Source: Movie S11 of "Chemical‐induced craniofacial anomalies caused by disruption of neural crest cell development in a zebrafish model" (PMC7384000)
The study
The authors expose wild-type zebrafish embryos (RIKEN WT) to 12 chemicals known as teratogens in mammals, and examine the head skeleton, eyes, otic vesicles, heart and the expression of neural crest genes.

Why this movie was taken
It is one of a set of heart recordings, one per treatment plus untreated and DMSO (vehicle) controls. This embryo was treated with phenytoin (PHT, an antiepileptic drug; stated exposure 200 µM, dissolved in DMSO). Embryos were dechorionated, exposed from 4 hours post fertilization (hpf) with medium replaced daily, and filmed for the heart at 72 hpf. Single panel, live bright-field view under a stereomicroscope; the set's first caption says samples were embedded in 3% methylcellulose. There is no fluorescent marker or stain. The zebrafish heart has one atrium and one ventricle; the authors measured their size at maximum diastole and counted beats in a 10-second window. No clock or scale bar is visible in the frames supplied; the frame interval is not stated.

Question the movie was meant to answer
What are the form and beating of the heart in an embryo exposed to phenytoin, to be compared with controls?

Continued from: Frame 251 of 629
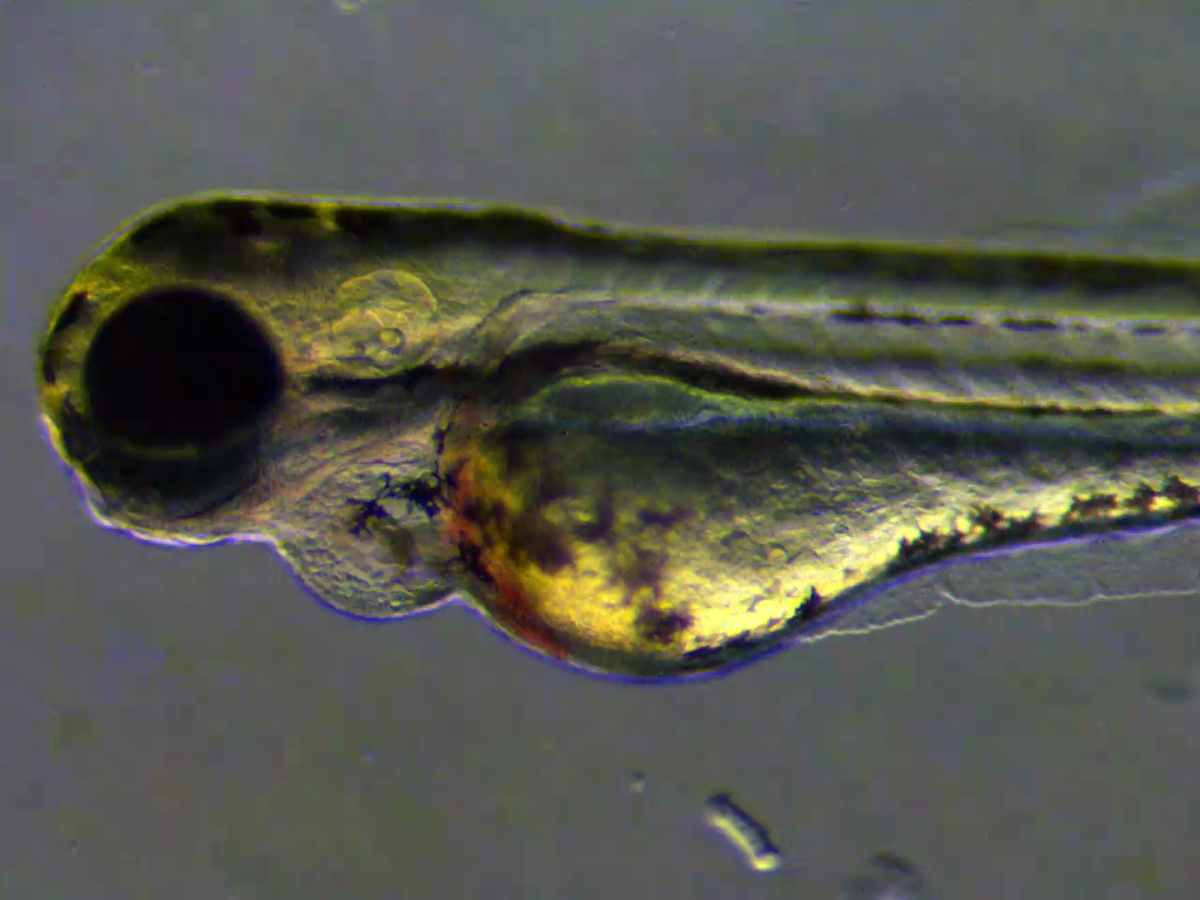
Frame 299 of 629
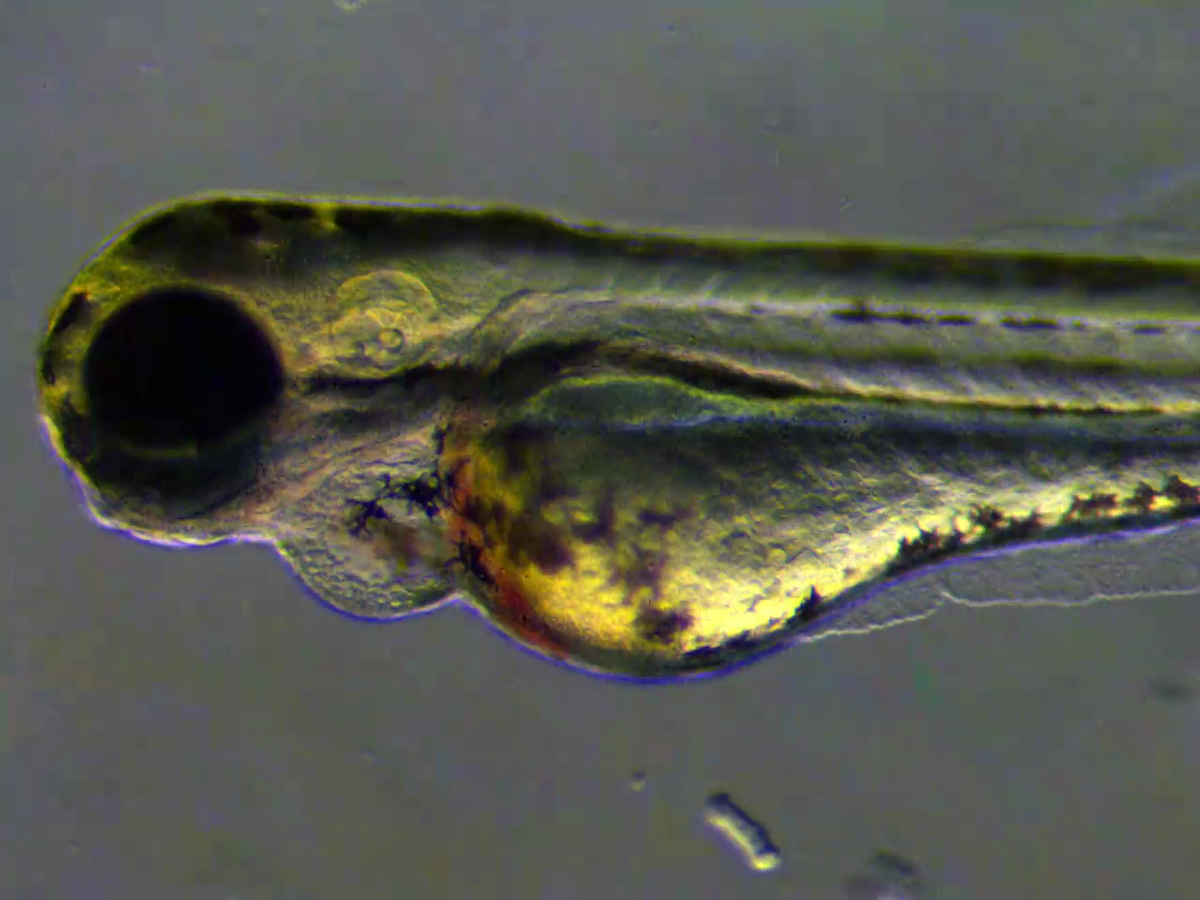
The heart completes another loop from emptied to filled to emptied and begins to refill, so its muscle still alternates between strong contraction and relaxation under phenytoin. The chamber that had just cleared regains a compact haemoglobin patch within about eight frames and stays filled for about 30. It then drops to a faint forward streak with a greyish area behind it, much like the earlier emptyings. By the end the tint has started to return beneath the melanophores, as expected when venous blood reloads the heart.

The front chamber was fullest at about frames 243 and 285, so this beat took about 42 frames, close to the earlier ones. The heart is emptied for about ten of those frames and filled or filling for the rest, so most of the cycle is diastole. That leaves ample time for the ventricle to load, and any slowing of the rate would lie in the wait between contractions more than in a drawn-out contraction. The pericardial bulge is unchanged.

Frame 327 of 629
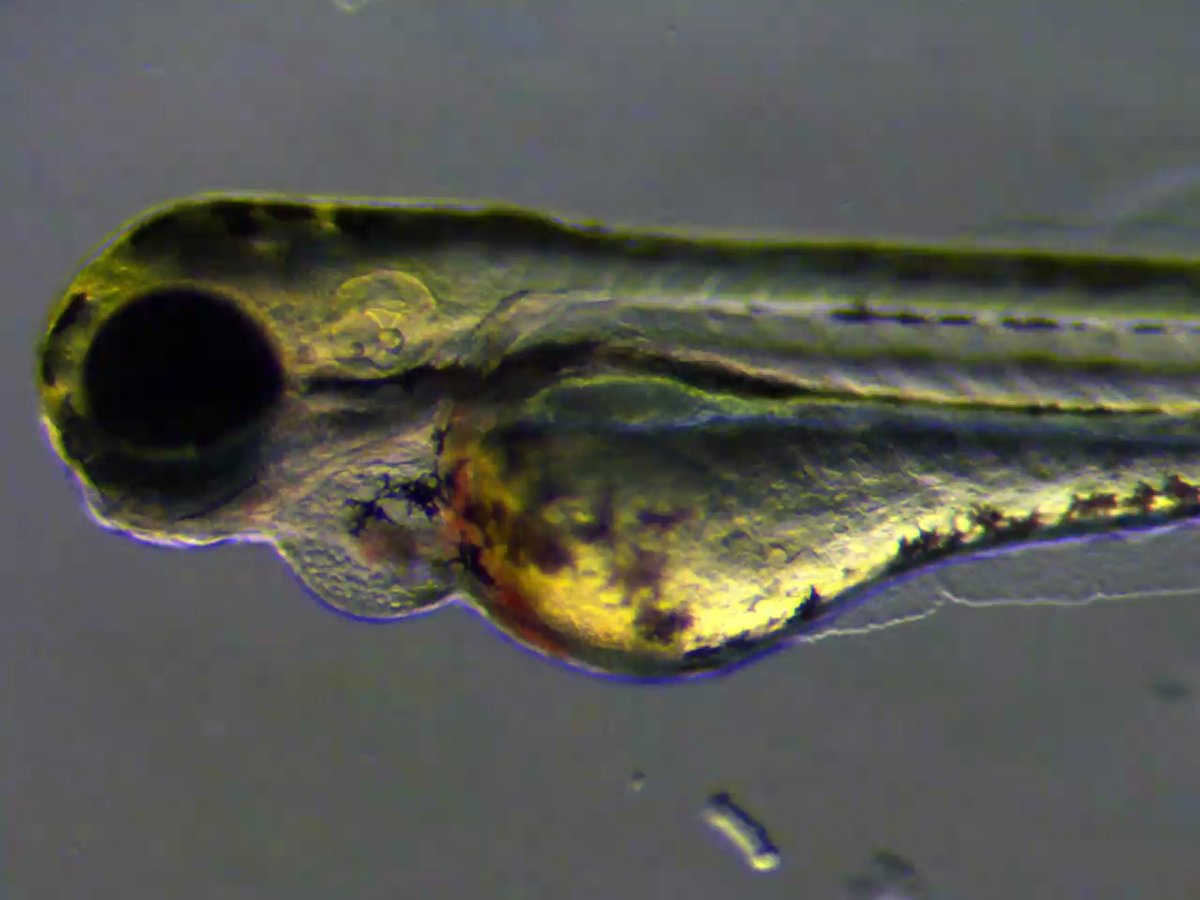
The heart is in one long filling phase and ends with the blood gathered farther forward, as expected when the atrium empties into a relaxed ventricle. Haemoglobin tint builds beneath the melanophores, stretches toward the yolk margin and stays there with small changes in extent. At the end the rear part pales and the blood lies in a compact forward patch. The valves and walls are unresolved, so rotation of the heart could add to the shift.

No near-clearing occurs, because this interval is shorter than one cycle and falls between two contractions. The filled state is thus ordinary diastole, not a pause or a weaker beat under phenytoin. Throughout it the front chamber loads gradually, which means venous return continues to supply the ventricle during the long wait. Blood still lines the yolk margin, and the head, otic vesicle and pericardial bulge are unchanged, so there is no visible sign of failing venous supply or growing oedema.

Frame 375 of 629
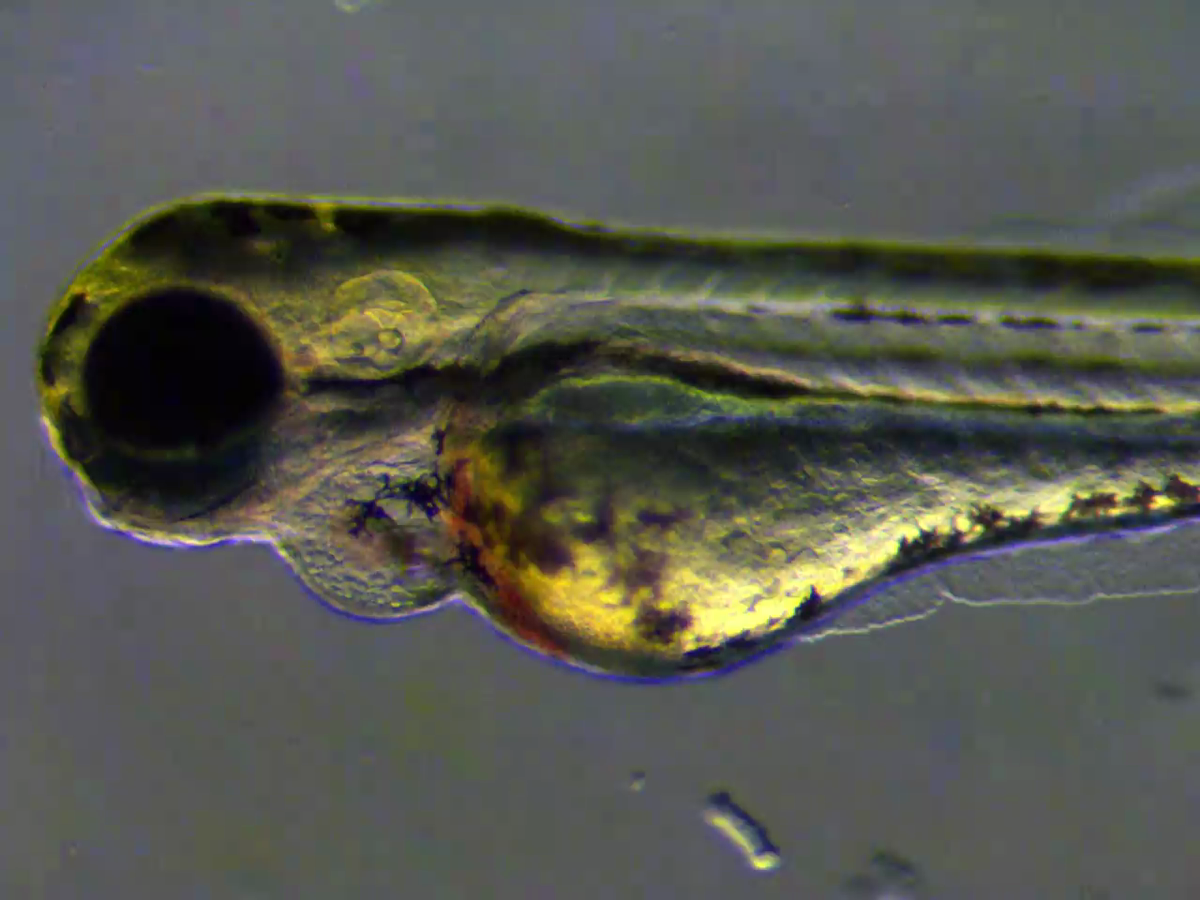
The heart ejects, refills, and by the end has begun the next contraction, so the interval spans slightly more than one cycle. The compact forward haemoglobin patch thins to a faint streak within about eight frames, as expected if the ventricle ejects its blood. About ten frames later tint appears in the part next to the yolk and then extends forward, probably as venous blood fills the relaxed atrium and loads the ventricle. The filled state lasts about 30 frames. In the final views the tint narrows and fades beneath the melanophores and the part near the yolk is pale, which fits the atrium having emptied and the ventricle starting to eject, although rotation of the heart could contribute.

These two contractions begin about 44 frames apart, in line with the earlier beats, and the clearing is as strong as before. Contraction has therefore not weakened under phenytoin over these beats. Blood still lines the yolk margin and the pericardial bulge is unchanged, so the inflow supply and the suspected mild oedema both look steady.

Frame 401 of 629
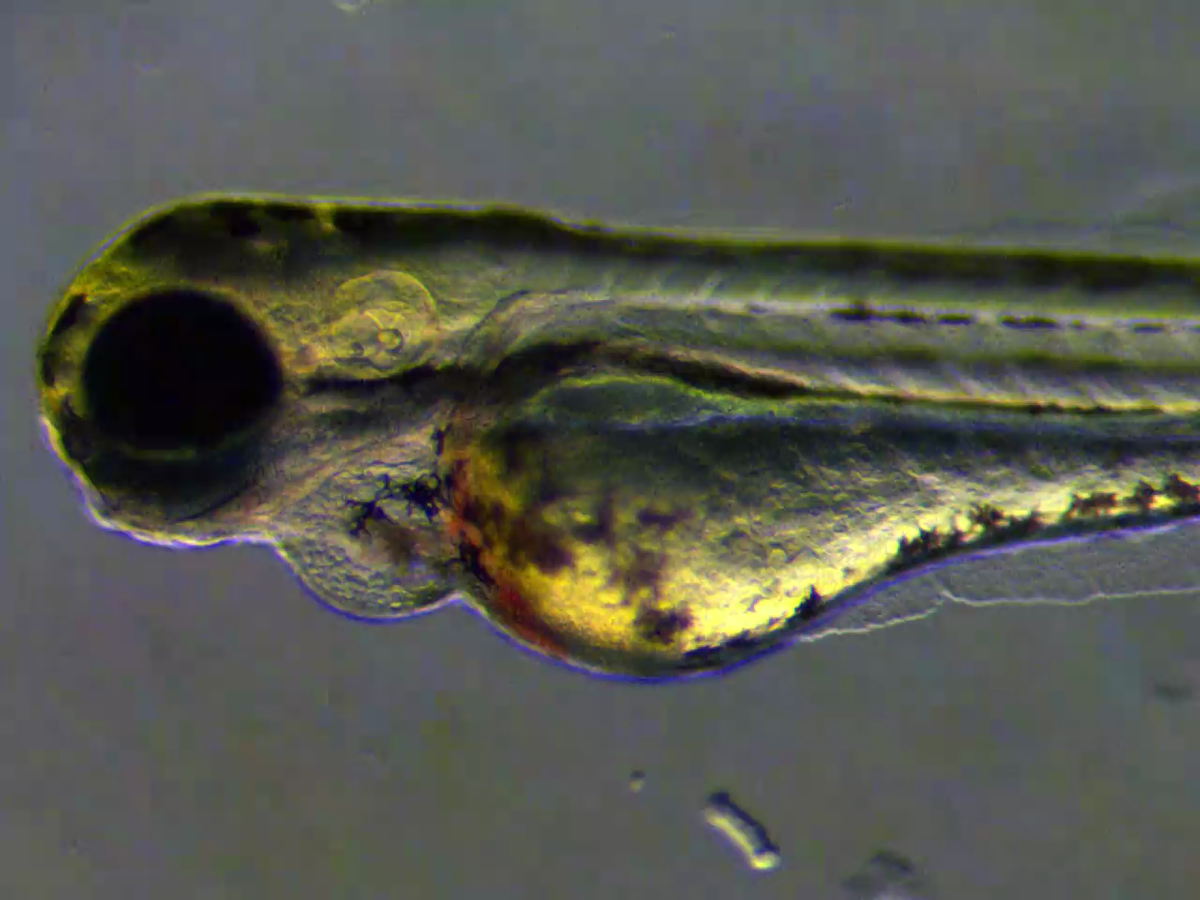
The heart completes an ejection and then refills rather slowly. The contraction begun at the end of the last interval soon leaves a faint forward streak with a greyish area behind it, as in the earlier emptyings. About ten frames after the start, haemoglobin tint is returning in the part toward the yolk, as expected if venous blood has entered a relaxed atrium. The region beneath the melanophores stays pale for longer and regains a broad, faint patch only in the second half of the interval, probably as the ventricle loads, although rotation of the heart could contribute.

The forward streak lasts for only a few frames, so contraction itself is not prolonged. The slower return of tint in the front chamber more likely reflects a thinner stream of red cells or slower filling on this beat than a failure to relax, since the front region has already lost its dense, filled look. No second emptying follows within the interval. Blood at the yolk margin and the pericardial bulge are unchanged.

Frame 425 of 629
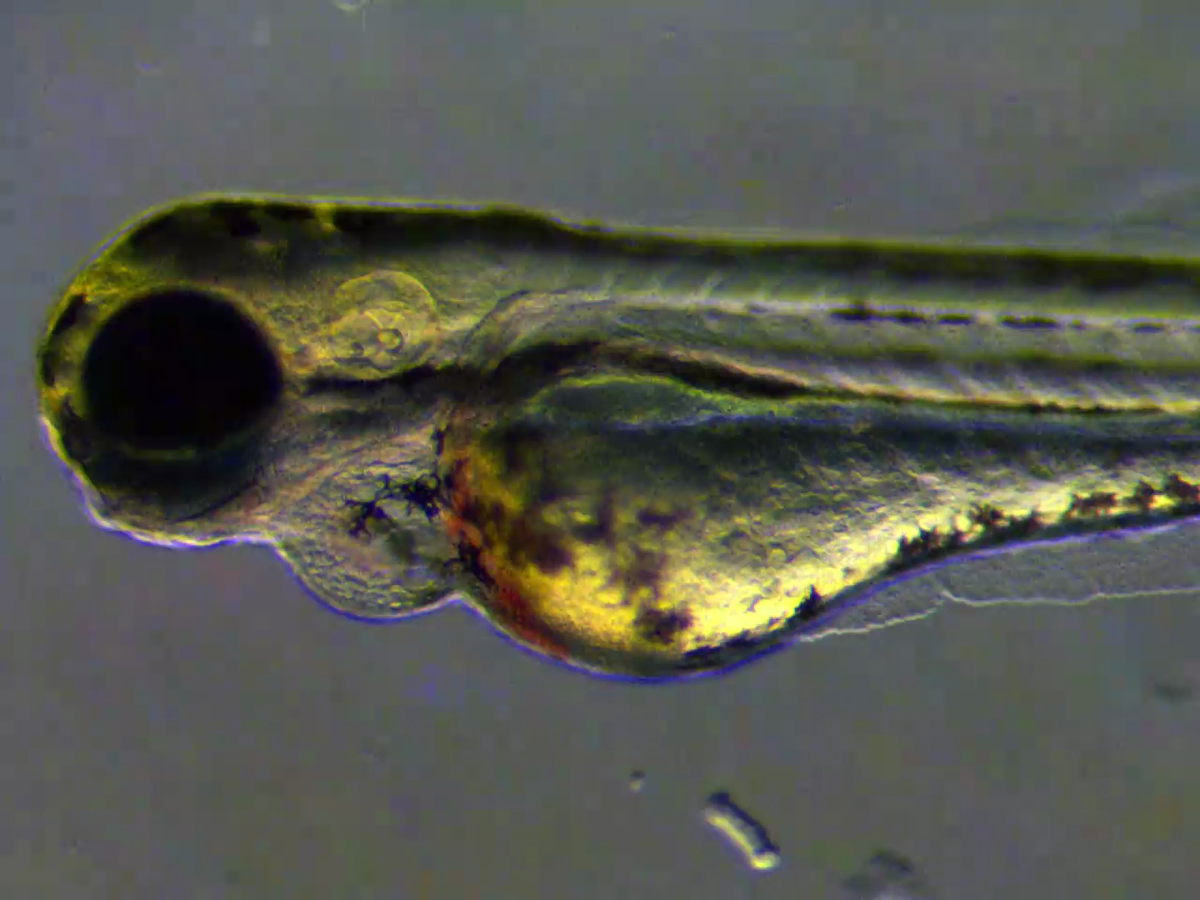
The heart runs from filled through ejection in back-to-front order, ending almost cleared of blood. The haemoglobin patch beneath the melanophores persists through the first few views, reaching back toward the yolk. It then gathers into a compact forward patch with a pale zone behind it, probably as the atrium finishes loading the ventricle. About four frames later only a faint forward streak is left, and in the last view even that has nearly gone, as expected if the ventricle expels its blood toward the gill arches. Rotation of the heart could still hide some of it.

The two emptied views belong to one contraction. The rear part pales only two to four frames before the front chamber starts to clear, so the delay from atrium to ventricle takes up a small part of the cycle of about 44 frames. There is thus no sign that phenytoin has greatly lengthened atrioventricular conduction on this beat, though the image changes too coarsely to measure a small delay. Blood still lines the yolk margin, and the pericardial bulge is unchanged.

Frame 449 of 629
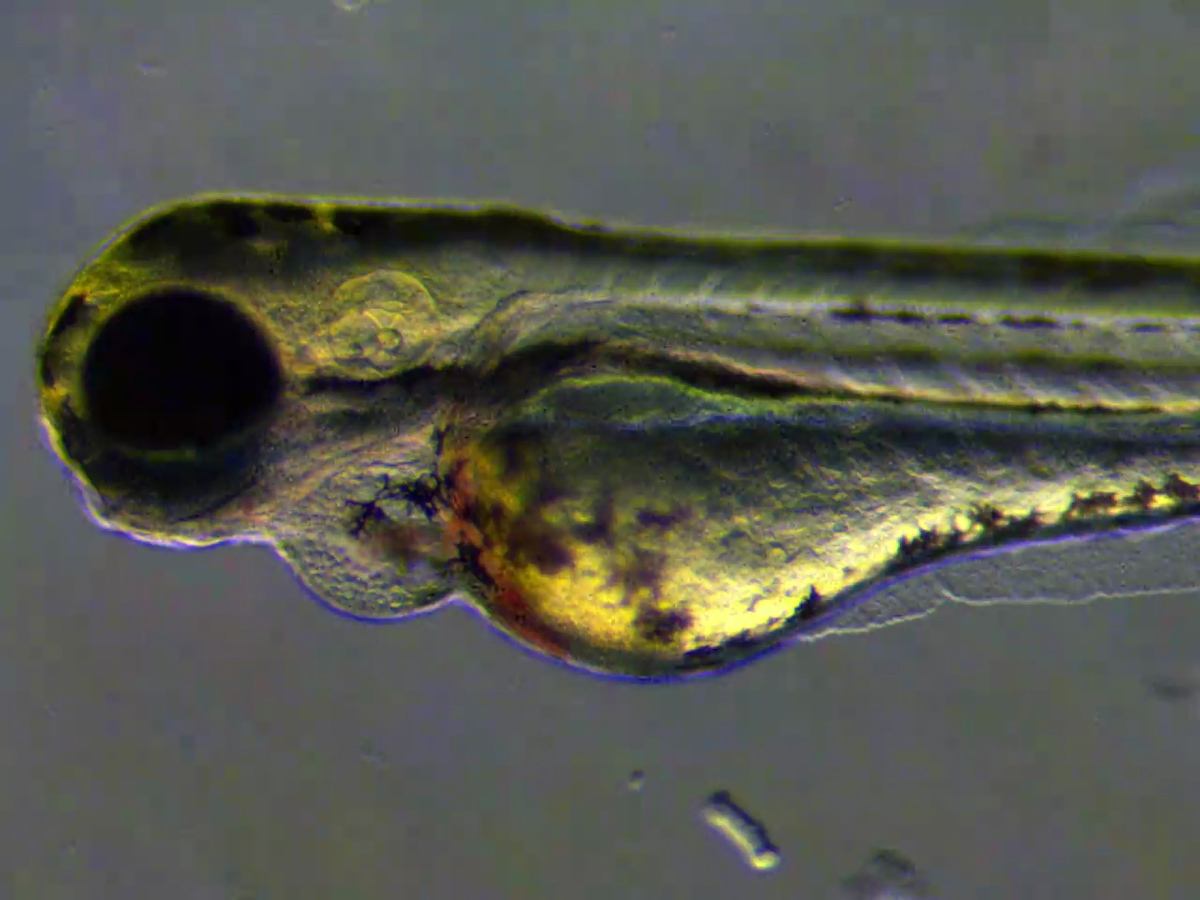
The heart relaxes and refills after the near-complete ejection that closed the last interval, and blood returns first on its venous side. At the start the chamber beneath the melanophores holds almost no haemoglobin tint, only the greyish patch that is probably contracted wall. About four frames later that patch is still there, but a faint tint has appeared behind it, toward the yolk. Within another four frames blood fills the region under the melanophores, and it stays there through the remaining views, varying in how far it reaches back. Venous blood entering the atrium and then loading a relaxed ventricle would produce this order, although rotation of the heart could contribute.

The greyish patch gives way to tint as blood returns, which supports reading it as blood-poor heart wall. These views follow a single beat, with no second emptying among them, so relaxation under phenytoin is prompt and the rest of the interval is diastole. The yolk-margin blood and pericardial bulge are unchanged.

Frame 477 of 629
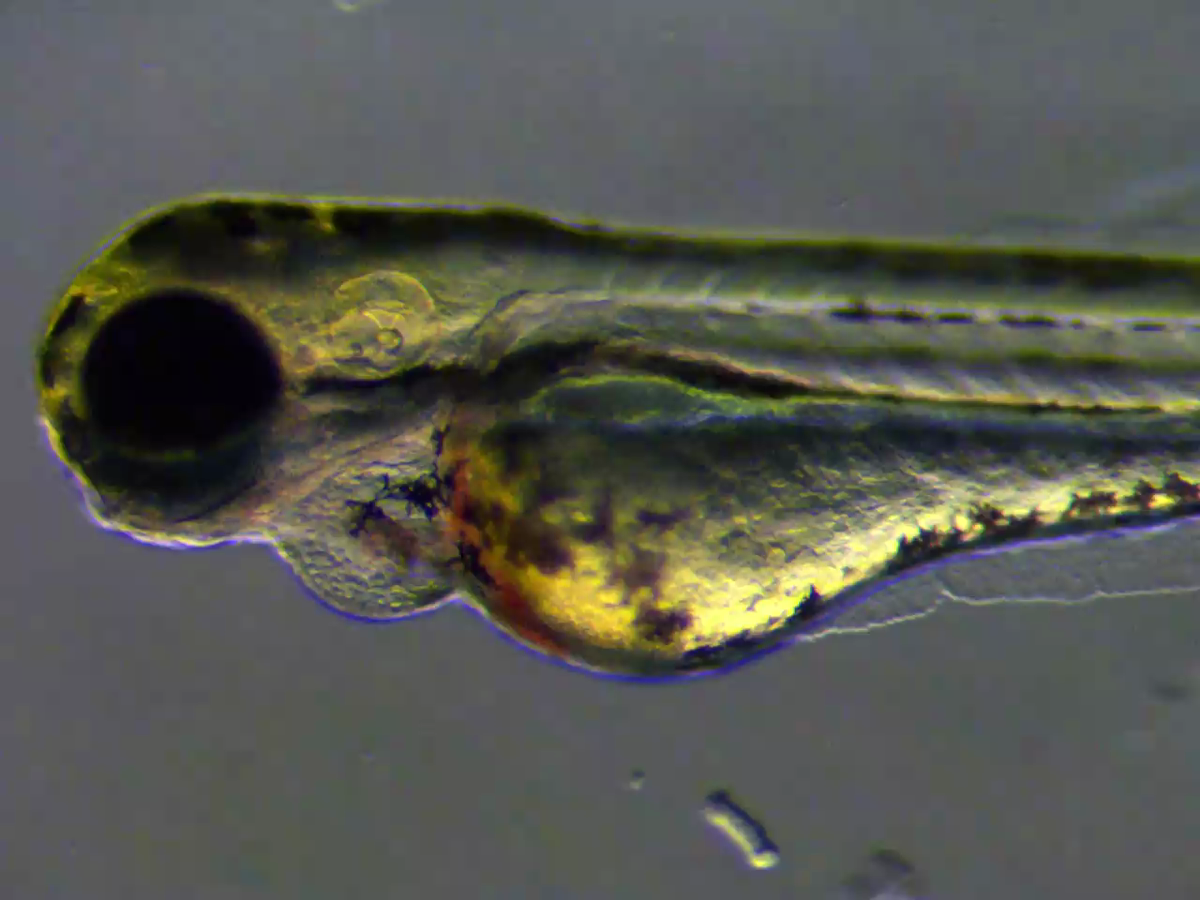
The heart again goes from filled to emptied to refilling, so contraction and relaxation still alternate under phenytoin. Blood reaches from beneath the melanophores back toward the yolk in the first three views. Within about five frames the rear part pales and the tint shrinks to a faint forward remnant with greyish, probably contracted wall behind it, as expected if the ventricle ejects toward the gill arches. The next view looks much the same. Tint then returns on the yolk side and ends as an oblique band under the melanophores with a pale area in front, which fits venous blood entering a relaxed atrium before the ventricle loads, although rotation could contribute.

The two emptied views belong to one contraction, and the emptied state lasts about ten frames. The front chamber was fullest about 42 frames after the previous peak, with no clearing between, so this spacing is the true beat period and the rhythm remains steady. The pericardial bulge and yolk-margin blood are unchanged.

